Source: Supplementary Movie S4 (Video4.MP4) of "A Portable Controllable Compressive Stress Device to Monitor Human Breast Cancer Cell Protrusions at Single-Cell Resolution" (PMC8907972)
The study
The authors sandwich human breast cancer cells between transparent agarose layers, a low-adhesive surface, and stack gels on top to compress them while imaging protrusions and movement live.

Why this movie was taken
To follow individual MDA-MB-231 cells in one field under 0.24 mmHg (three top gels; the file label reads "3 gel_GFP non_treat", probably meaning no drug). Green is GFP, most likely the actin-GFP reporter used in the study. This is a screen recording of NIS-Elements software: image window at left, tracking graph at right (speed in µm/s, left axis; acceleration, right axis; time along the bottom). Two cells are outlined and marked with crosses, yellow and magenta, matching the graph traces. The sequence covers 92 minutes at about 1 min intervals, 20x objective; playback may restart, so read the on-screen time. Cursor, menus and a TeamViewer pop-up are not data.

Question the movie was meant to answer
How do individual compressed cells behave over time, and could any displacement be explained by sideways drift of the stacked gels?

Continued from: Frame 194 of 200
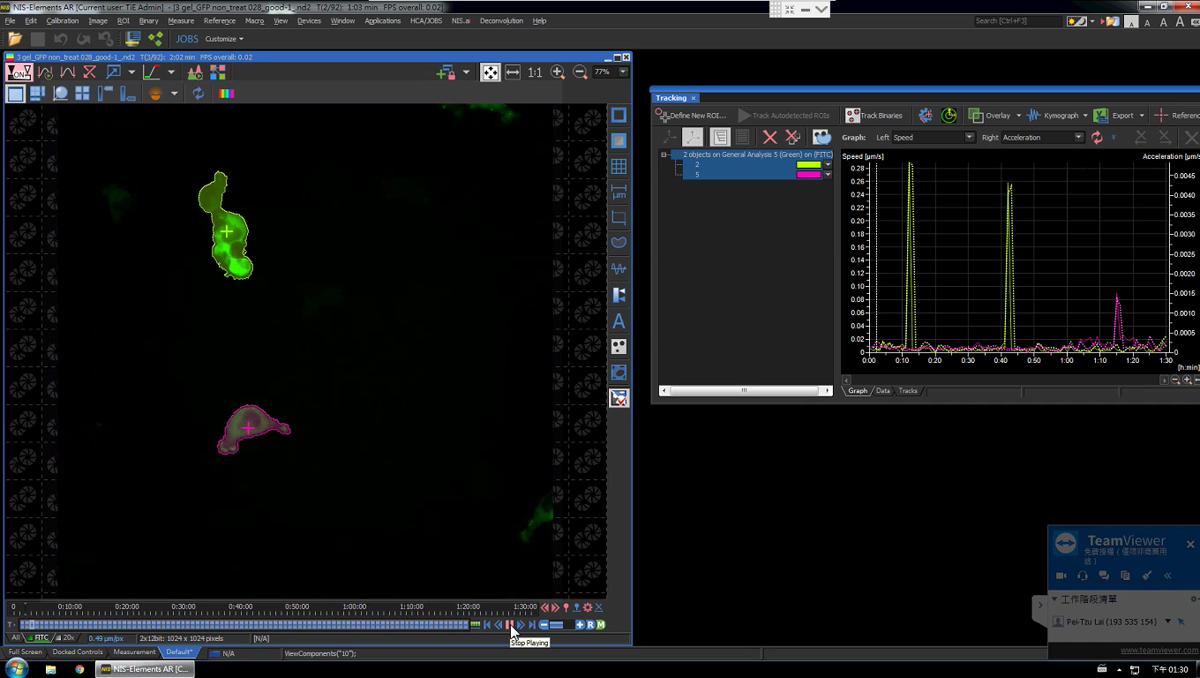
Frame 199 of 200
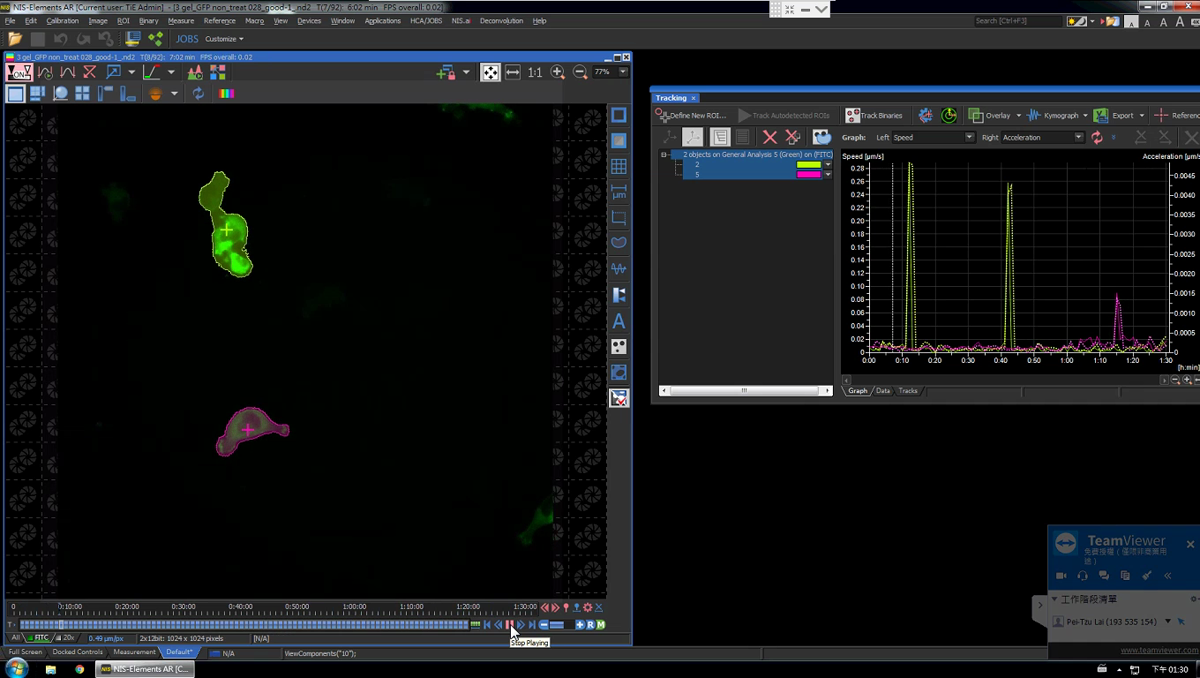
The bright cell starts to remodel before its main shortening, over about 2 to 7 min on the replayed clock. At the end away from the dim lobe, its GFP patch turns from an oval lying across the cell into a block running along it. The flank beside the dark region indents further, and the shoulder next to the neck rounds up. This fits cortical actomyosin contraction displacing the contents, though thickening could contribute. The free end draws in only 1–2 µm, so most of the roughly 5 µm shortening comes later. The indentation I called possible flicker now looks like the real start of the notch.

The magenta cell creeps about 2 µm away from the bright cell, near the measurement limit. Its broad foot loses its two-toed edge and becomes blunt, probably through protrusion turnover. The dim lobe stays put and remains inside the outline, and the two tracked cells do not share a shift, so uniform gel drift is not evident.

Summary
MDA-MB-231 cells crawl by coupling actin protrusion to actomyosin contraction; under 0.24 mmHg between low-adhesive gels, each cell here behaves differently. The magenta cell starts with two actin-rich feet. From 0 to about 61 min it stretches at both ends and slides roughly 17 µm sideways, across its long axis and away from the bright cell. One process then thins and is lost within about two minutes near 76 min, while the opposite end forks and leads; the body turns and travels roughly another 17 µm along its axis, mostly before 85 min. It then stalls as a lobe forms at the rear near 88 min. The nucleus ends about 28 µm from its start, averaging 0.005 µm/s.

The bright cell shortens (2–14 min), gathers its GFP into a compact block (30–36 min) and becomes two rounded compartments, staying within several micrometres of its start. Contraction is the probable cause. The dim lobe beside it hardly moves, although their junction widens (43–50 min) and later narrows. The right-edge cell extends a foot for about 25 min, holds it to about 40 min, then lets it thin and retracts it between about 43 and 63 min before leaving the field. Everything after frame 110 is replay, not independent evidence.

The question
The movie answers partly. Individual behaviour is clear: one cell elongates, slides, loses a process and migrates while another remodels in place (frames 1, 67, 98, 110, 163). Uniform gel drift cannot explain the magenta cell's travel. In the first 14 min its body moves while both tips hold; the bright cell and dim lobe barely move; the right-edge cell withdraws another way; and a faint cell beyond the lobe moves about 18 µm largely opposite to the magenta cell's first leg (frames 110–111, 123, 180). A debris speck beside the magenta cell stays fixed, so the image did not shift. The yellow speed spikes, near 13 and 43 min, are mainly segmentation losing and regaining the lobe (frames 38, 67); the magenta peak near 76 min is mostly shape change. Small or local slip of the top gel remains possible without beads attached to it. Without top gels, the study's Movie S2 shows a rounded, blebbing cell and Movie S3 shows near-stationary beads, but with two tracked cells this movie alone cannot show what pressure causes.

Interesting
First, the magenta cell moves sideways for an hour before it loses a process and turns toward the remaining foot. The early slide with held tips suggests tension between two anchored feet, and the sudden loss suggests rear release under tension. I am confident of the order and directions, less of the mechanism. Myosin and adhesion reporters, with ROCK or myosin inhibition, would test whether contraction drives both.

Second, actin is concentrated in both of its feet early and fades there, relative to the body, over the first hour. The feet still extend and fork, so protrusion continues with less visible actin enrichment. Bleaching affects the whole cell but not this ratio, though focus could. Faster, unsaturated imaging with a volume dye would test it.

Third, the dim lobe and bright body keep a steep brightness step while their junction changes width, and the lobe alone shows a rim around a dark centre. They are probably two touching cells with different reporter levels, with moderate confidence, since the outline's tint hides the boundary. Membrane and nuclear dyes would show the cell number, and photobleaching a freely diffusing dye would test whether cytoplasm is continuous.

